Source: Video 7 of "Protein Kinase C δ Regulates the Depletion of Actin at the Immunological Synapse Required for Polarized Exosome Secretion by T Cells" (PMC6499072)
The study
The authors put human Jurkat T cells in contact with superantigen (SEE)-loaded Raji B cells, which act as antigen-presenting cells, so that immune synapses form. They test what protein kinase C δ, an enzyme activated by the lipid diacylglycerol (DAG), does in secretory traffic, actin organisation and exosome release.

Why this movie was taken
It follows two DAG-binding proteins for comparison with protein kinase C δ. Two separate recordings are side by side. Left: a Jurkat cell expressing DsRed2-PKD1 (red), a tagged DAG-activated kinase. Right: a different Jurkat cell expressing GFP-C1bPKCθ (green; printed "GFP-C1bPKCthetha"), a DAG sensor that does not brighten on binding, so its location is what is read. Blue in both panels is the CMAC dye loaded into the Raji cells. Live time-lapse fluorescence; printed clocks start at 0.00 min in both panels, and the left reads 28.00 min in the last frame, where the right panel is blank. Playback 4 frames per second. No scale bar is given. The caption does not mention any gene silencing in these cells.

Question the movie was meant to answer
Where in the T cell is each DAG-binding protein while it contacts the Raji cell, and does that distribution change with time?

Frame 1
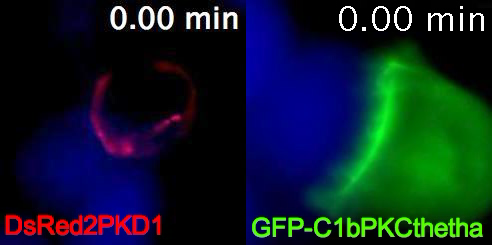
The T cells have already engaged their Raji partners, and in both recordings a DAG-binding protein is enriched at the contact, so recording zero is probably not the moment of first touch. SEE bridges MHC class II on the Raji cell to the Jurkat T-cell receptor. From other work, the receptor then activates PLCγ1, which cleaves PIP2 into IP3 and DAG. DAG stays in the membrane and recruits proteins through their C1 domains, while DAG kinases remove it, so a bound protein can report where the lipid persists.

DsRed2-PKD1 lines much of its T cell's edge, strongest on the side facing the Raji cell but continuing in fainter, broken stretches around the flanks. Its interior is nearly dark, suggesting that most visible kinase is at the cortex, although display contrast could hide a cytosolic pool. In the other cell, GFP-C1bPKCθ forms a nearly continuous band along the broad, curved synapse, consistent with DAG there. A substantial diffuse pool remains inside, presumably unbound sensor, with a vaguely brighter internal region I cannot identify. Some of the band could also come from folded or overlapping membrane.

The test is whether either protein stays spread along the synapse, concentrates, or leaves as signalling matures.

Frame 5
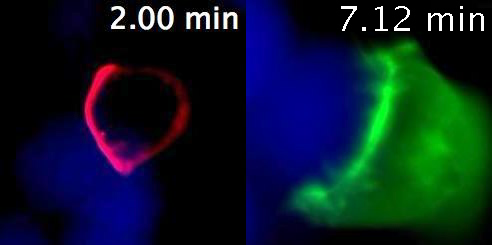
PKD1 builds up along the T cell cortex within two minutes, consistent with more DAG becoming available there. Its broken outline nearly closes into a ring, with the steepest rise between 0.50 and 1.00 min along one flank, where signal far from the first contact almost triples. That flank starts at the Raji contact but continues well past the visible dye. The dye picture has not been renewed since time zero, however, so a Raji cell arriving beside the flank would not yet show. The T cell meanwhile draws its Raji-facing end into a blunt point, and the short bright streak on its other flank disappears, probably as a membrane fold flattens. A shift in focus could also sharpen the ring, and the dark interior shows no cytosolic pool being depleted.

Over a longer 7.12 min, the other cell keeps its C1bPKCθ band across the synapse, implying that DAG production there continues to offset its removal. The band rises from about 2 to 2.7 times the interior just behind it, but the first image is blurred, so better focus explains part of this. The band's ends become ruffled, and a sensor-rich lobe spreads around the Raji cell, probably an actin-driven protrusion. Stacked membrane may account for the lobe's brightness.

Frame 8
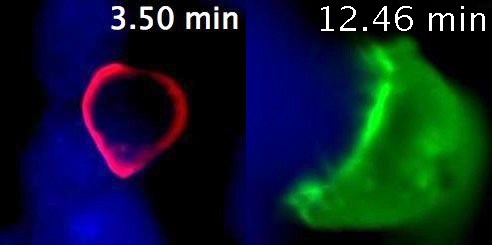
PKD1 is still rising around the T cell cortex from 2.00 to 3.50 min, with no sign yet of dispersing or collapsing to one spot. The ring stays strongest on the same flank, which already reaches the display limit, so further gain there may be hidden. The unapposed side gains most in proportion, its faintest stretch more than doubling, and the ring closes as the T cell rounds slightly. DAG supply therefore probably still exceeds removal, even away from the first contact. I should correct my earlier limit on the contact: at 3.50 min Raji dye lies beside nearly the whole bright flank, so this side may be synaptic after all. That dye appears in one step because its picture is renewed only every 3.5 min. A second Raji cell could have arrived, or come into focus, at any time since zero, and its engagement might explain the flank's sudden early filling. PKD1 also persists on the opposite, unapposed side.

The C1bPKCθ sensor still marks DAG at the other synapse at 12.46 min, but its band now breaks near one end, and the lobe at the other end resolves into small folds, probably through actin remodelling of the synaptic edge. A dark, vacuole-like space excludes sensor deeper in the cell.

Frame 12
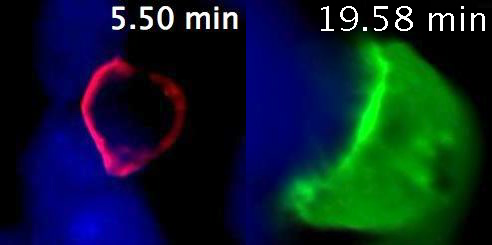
PKD1 is beginning to leave the T cell cortex unevenly, so the peak reached at about 3.50 min is giving way to a stronger bias toward the Raji cell. Over two minutes the unapposed side dims and thins to roughly half, and a gap opens where that side meets the synaptic flank, which loses only about a tenth. Probably DAG is now removed faster than it is supplied away from engaged receptors. A tilt of the cell could also break the ring. At the blunt end PKD1 spreads into a hazy inner layer, either released kinase or sloping membrane.

Over 7.12 min, the other cell holds C1bPKCθ at its synapse to 19.58 min, and the break in the band closes while its middle thickens. The earlier break was therefore a passing membrane rearrangement rather than lasting DAG loss. The interior just behind the band brightens by about a third while the rear of the cell dims by a similar share, so the diffuse pool shifts toward the synapse. The band therefore stands out less than before, although its clipped brightness hides how much. Deeper inside, sensor-rich patches become more distinct beside the enlarging dark space. They may be DAG-containing endomembranes, perhaps Golgi, or merely cytosol squeezed between organelles.

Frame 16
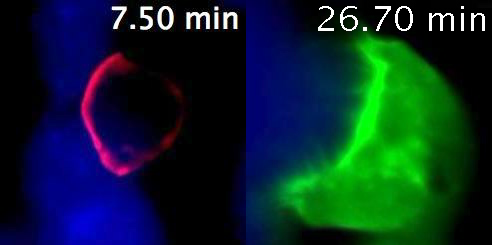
PKD1 is now becoming strongly polarised, because the T cell loses it from the unapposed cortex much faster than from the Raji-facing flank. The unapposed loss is steady from 5.50 min and leaves a thin, broken trace with roughly a quarter of its earlier signal, while the synaptic flank falls by only about 10 to 20%. Bleaching alone should have dimmed both sides equally, although display clipping may hide some loss on the flank. DAG therefore probably outlasts its removal only near engaged receptors, although a tilting cell could contribute. The interior gains no obvious signal, so where the lost kinase goes is unclear. At the blunt end, the haze resolves into a small ring that persists from 6.50 min, perhaps an internalised vesicle or a membrane fold.

Over 7.12 min, the other cell's C1bPKCθ band thickens slightly along much of the synapse, consistent with sustained DAG or more stacked membrane. The interior behind it brightens by nearly a third as the rear dims again, so the diffuse pool gathers toward the synapse and the band gains no visible contrast over it. Internal patches brighten and gather nearer the synapse as the outermost one fades. This resembles polarising endomembrane, perhaps Golgi, but nothing here identifies it. The dark space no longer enlarges, so its earlier growth was not a lasting trend.

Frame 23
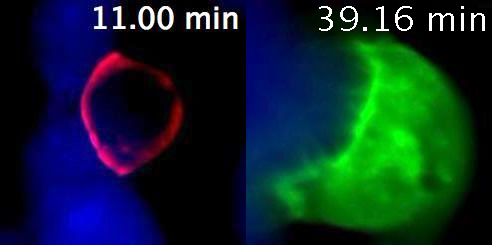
PKD1 returns to the T cell's unapposed cortex, so its strong bias toward the Raji cell was temporary. The gap beside the synaptic flank fills by about 8.50 to 9.00 min, and the far side then brightens and thickens through 11.00 min, while the synaptic flank stays bright. I should soften my earlier inference that DAG persists only near engaged receptors: cortical DAG may fluctuate, or cell tilt may move that membrane in and out of focus. Recovery argues against bleaching as the cause of the earlier loss. The small ring blurs into haze, leaving its identity open.

In the other cell, C1bPKCθ stays thickly banded until about 30 min, then the band thins and becomes uneven by 39.16 min, suggesting falling synaptic DAG or unfolding membrane. Internal patches meanwhile merge into a bright arch around a rounded, dimmer region, possibly the nucleus. This suggests perinuclear endomembrane, perhaps Golgi; whether sensor moved there from the synapse is not shown.

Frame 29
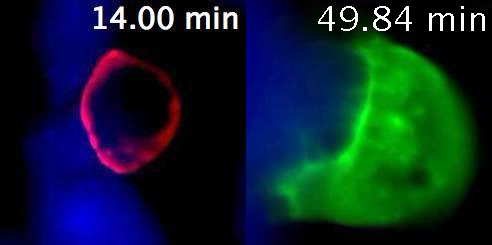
PKD1 has settled back into a near-steady distribution around the T cell cortex. From 11.00 to 14.00 min the synaptic flank stays bright and the unapposed side keeps its recovered kinase, peaking near 13.00 min before easing slightly, so the earlier loss has not recurred. DAG supply and removal are probably close to balance again. The blunt end gains about a third as its haze spreads inward, and small loops reappear by about 13.00 min, consistent with sloping, folded membrane or vesicles carrying PKD1.

The other cell keeps C1bPKCθ at its synapse to 49.84 min, so DAG probably persists there. The band is now a narrow, smoother line that loses some brightness, but the interior behind it dims more, so the band's enrichment is held or slightly regained, at about 1.4 times its surroundings. The lobe around the Raji cell meanwhile dims and shrinks. Inside, the arch gradually fades to one compact spot, so it was not a stable outline of the nucleus. Endomembrane may be reorganising or leaving focus. The small change in contrast gives no evidence that sensor moves from the arch to the synapse.

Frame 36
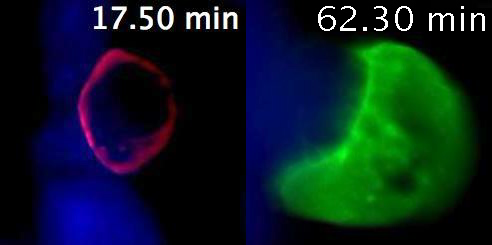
C1bPKCθ dims across the whole T cell while the cell simplifies its edge. From 49.84 to 62.30 min the band loses about a tenth of its brightness, but the interior behind it dims equally, so its enrichment stays near 1.4-fold and gives no clear sign of falling synaptic DAG. Bleaching or a focus change could explain the shared dimming. Within the contact, enrichment drops slightly near the lobe and rises along the stretch farther away, so the sensor is spread more evenly. The ruffled lobe rounds into a smooth bulge by about 58 min, probably as actin-driven folding subsides. From about 57 min a sensor-rich strand links the band to the internal spot, which itself barely moves. This could be endomembrane reaching toward the synapse or an infolded synaptic membrane, but direction of sensor transport cannot be read. The broad dim area emerging behind it may be the nucleus.

In the other cell, PKD1 fades substantially around the cortex, from about 14.50 min. The unapposed side and the part of the Raji-facing flank nearest the blunt end each lose roughly half, and by 17.50 min a gap opens on the unapposed side. Its earlier recovery was therefore not permanent, and this time the synapse is not spared, so cell-wide DAG loss, bleaching or defocus are all possible. Puncta inside the blunt end suggest PKD1-bearing vesicles or folds.

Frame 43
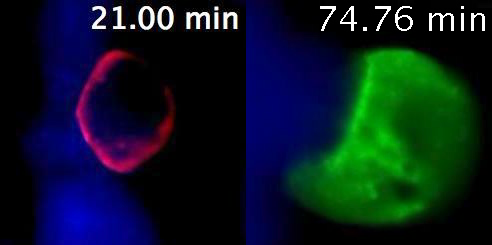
C1bPKCθ is redistributing along a synapse that is itself changing shape, so DAG signalling looks uneven rather than uniformly fading. From 62.30 to 74.76 min the deeply curved contact straightens, and the lobe embracing the Raji cell dims and draws back slightly, probably as the actin-supported edge relaxes. The bright focus where band meets lobe spreads out and weakens, its enrichment falling from about 1.4-fold to almost none, while the straighter stretch stays distinct and rises slightly to about 1.6-fold. Any fall in synaptic DAG therefore applies only to part of the contact. Inside, the sensor-rich strand loosens from the band and extends toward the dark space, which argues against an endomembrane steadily advancing on the synapse; a focus shift could contribute.

The other T cell restores PKD1 to its Raji-facing flank and blunt end, which regain well over half again of their 17.50 min signal. The recovery argues against bleaching as the main cause of the preceding loss. At the same time the upper unapposed cortex empties and its gap widens through about 20.50 min, while the stretch beside the blunt end keeps and slowly gains kinase. Polarity thus returns by gain at the contact as well as loss opposite it, probably because DAG is again supplied there, though tilt remains possible.

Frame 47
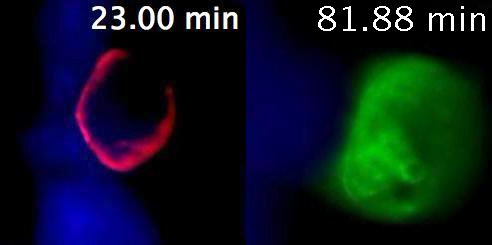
The second T cell loses its distinct C1bPKCθ band at the synapse between 76.54 and 81.88 min, but this cannot be read simply as DAG disappearing. As the band fades into the interior level, the lobe embracing the Raji cell shrinks and the contact corner rounds off, which would fit a T cell relaxing its synapse as receptor signalling wanes. However, the cell's outer edges blur while a fine new outline appears near the former lobe, so a shift in focus or a rolling cell probably explains much of it. The Raji dye is also dimmer at 81.88 min, but its picture is renewed only about every 9 min and has dimmed before while the band was sharp, so it does not settle the matter. A sensor-lined ring sharpens beside the dark space by 78.32 to 80.10 min, then looks incomplete. It may be a vesicle with DAG-containing membrane, brought into view rather than newly formed.

PKD1 stays polarised in the other T cell: the cortical gap widens as its synaptic-side end recedes, while the blunt end and adjoining unapposed flank thicken and brighten. DAG availability or membrane folding probably differs locally, and this brightening argues against bleaching as the gap's cause.

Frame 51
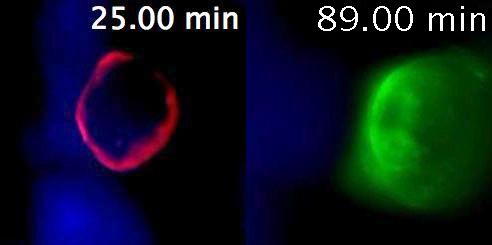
The C1bPKCθ sensor again marks a distinct band on the T cell's Raji-facing side, supporting the view that its earlier loss was not a lasting disappearance of DAG. The band sharpens from 83.66 min and is brightest by 89.00 min, but only along the half farther from the former lobe, and it now bows outward and sits behind a blurred apron of cell. The T cell also extends out of view on its far side, and the dark space and sensor-lined ring vanish by about 87 min. The cell is therefore probably rolling or shifting, bringing a different membrane section into focus. Whether this membrane still touches the Raji cell is uncertain. A sensor-rich mass lies against the band around a dark oval, perhaps endomembrane beside an organelle.

In the other T cell, PKD1 partly reoccupies the unapposed cortex: a faint spot appears in the gap at 24.50 min, then the cortical arm reaches it by 25.00 min. The same half minute brings a first decline of about 15% at the blunt end and the lower Raji-facing flank, so kinase is lost near the contact as it is gained opposite. Polarity thus relaxes again, through fluctuating DAG or tilt. The blunt end's inner haze clears, leaving one faint punctum, perhaps a vesicle.

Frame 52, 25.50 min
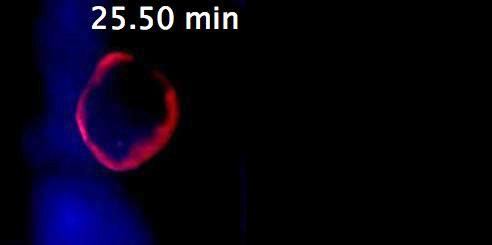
PKD1 is shifting from the contact side of the T cell toward the unapposed cortex, even over this half minute. The blunt end loses about 15% and the Raji-facing flank somewhat less, while the unapposed arm gains about 10% and extends a little without closing the gap. The flank is still a continuous line, so the change is early and small, but it continues the direction of the previous half minute. DAG supply is therefore probably beginning to fall behind removal near the contact, or the cell is tilting so that the far cortex comes into better focus. The single inner punctum is still just visible.

The C1bPKCθ recording has ended, so its blank panel says nothing about that cell. Its last view, at 89.00 min, showed sensor still banded on the Raji-facing side, consistent with DAG persisting there, but the late shift of the cell leaves open whether that membrane was still synaptic. Whether the sensor eventually leaves is not shown.

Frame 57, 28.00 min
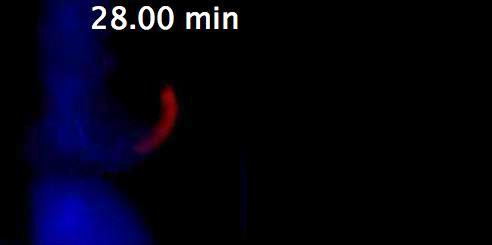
PKD1 now leaves most of the T cell cortex, going first and most completely from the blunt end and the Raji-facing flank. The loss is already clear at 26.00 min, when the flank is down by about a fifth and the blunt end by more; the flank breaks into fragments by 27.00 and is empty by 28.00 min, along with the cortex beyond the gap. The unapposed arc behaves oppositely at first, strengthening by about a fifth to 27.00 min before it too shortens and dims. Polarity has thus reversed, which weakens my earlier view that PKD1 is held best near engaged receptors.

Probably synaptic DAG falls as receptor signalling wanes or DAG kinases outpace supply, releasing PKD1. The interior does not brighten, but kinase diluted through the cytosol could fall below display. The fragments fade in place, and the Raji dye picture renewed at 28.00 min closely matches that from 24.50 min, arguing against a large shift of the Raji cells or focus. The T cell alone could still have tilted, which would also explain the brighter far arc. Bleaching would not be so selective. Whether PKD1 returns, as before, is not shown.

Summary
SEE links Raji MHC class II to the Jurkat receptor. From other work, PLCγ1 then makes DAG, which recruits C1-domain proteins including PKD to membranes (PMC5103287) until DAG kinases remove it (PMC5126041). Both T cells were already engaged at clock zero. PKD1 was strongest toward the Raji cell, then filled the cortex, peaking as a closed ring at about 3.5 to 4 min. The unapposed cortex lost roughly three quarters of its PKD1 from 5.5 to 7.5 min and regained it by 11 min. From 14.5 to 17.5 min PKD1 fell by about half on the unapposed side and on part of the Raji-facing flank. The flank and blunt end then recovered by 21 to 23 min, while the upper unapposed cortex stayed empty until 24.5 min. From about 25 to 28 min the blunt end and flank emptied, while the unapposed arc brightened to 27 min and then dimmed.

In the other cell, C1bPKCθ formed a synaptic band up to about 2.7 times the interior behind it. The band looked thick until about 30 min, but that interior doubled as the rear of the cell dimmed, so enrichment fell to about 1.3-fold by 39 to 44 min. It stayed near 1.4-fold to 62 min, then was lost beside the retracting lobe but kept along the straighter stretch to 74.76 min. The band was lost from view by 81.88 min, and a band reappeared by 89 min, probably with cell rolling or refocusing.

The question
PKD1 occupies the cortex on both Raji-facing and unapposed sides, usually biased toward the Raji cell, and its distribution clearly changes (0, 3.50, 7.50, 17.50, 23.00 and 28.00 min). C1bPKCθ is enriched along the synapse over a diffuse interior pool. It persists there for about 75 min, but its contrast with that pool is strongest in the first minutes (5.34, 39.16 and 62.30 min); after 81.88 min its position relative to the synapse is uncertain.

The movie answers partly. Location is clear early, but each protein is shown in one cell, without a membrane marker or a known time of contact, and the Raji dye is renewed only every 3.5 or 9 min. Much of the early bright signal is clipped on display. DAG changes therefore cannot be separated from folding, tilt or focus, and no comparison with PKCδ is possible here.

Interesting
First, PKD1 leaves and returns over minutes, on the unapposed cortex and once on the Raji-facing flank. DAG may fluctuate across the whole cortex, or the cell may tilt. Confidence is moderate in the change, low in its cause. Volumetric imaging with a membrane marker, with and without DAG kinase inhibition, would test this.

Second, the Raji-facing side loses PKD1 within about three minutes at the end, just as the opposite arc brightens. PKD is recruited by DAG-activated PKCs as well as by DAG (PMC5103287), so release may not require DAG loss. Confidence is moderate in the loss, low in the mechanism. PKD1 and a DAG sensor should be imaged in one cell, with kinase-dead PKD1 and longer recording.

Third, C1bPKCθ's diffuse pool and internal patches gather toward the synapse by 26.70 min, form an arch by 39 min, then a compact spot by 49.84 min. DAG-containing endomembrane, perhaps Golgi, may be reorganising, or it may be cytosol between organelles. Confidence is low. Golgi and centrosome markers, plus a C1b mutant that cannot bind DAG, would decide.

Fourth, the sensor stays synaptic for over an hour here, whereas a C1 probe in cytotoxic T cells left the synapse by 4:24 (min:s) in one published example (PMC6162341). Lasting helper-type contacts may sustain DAG longer. Confidence is low from one cell; matched imaging of both cell types with one probe would test it.

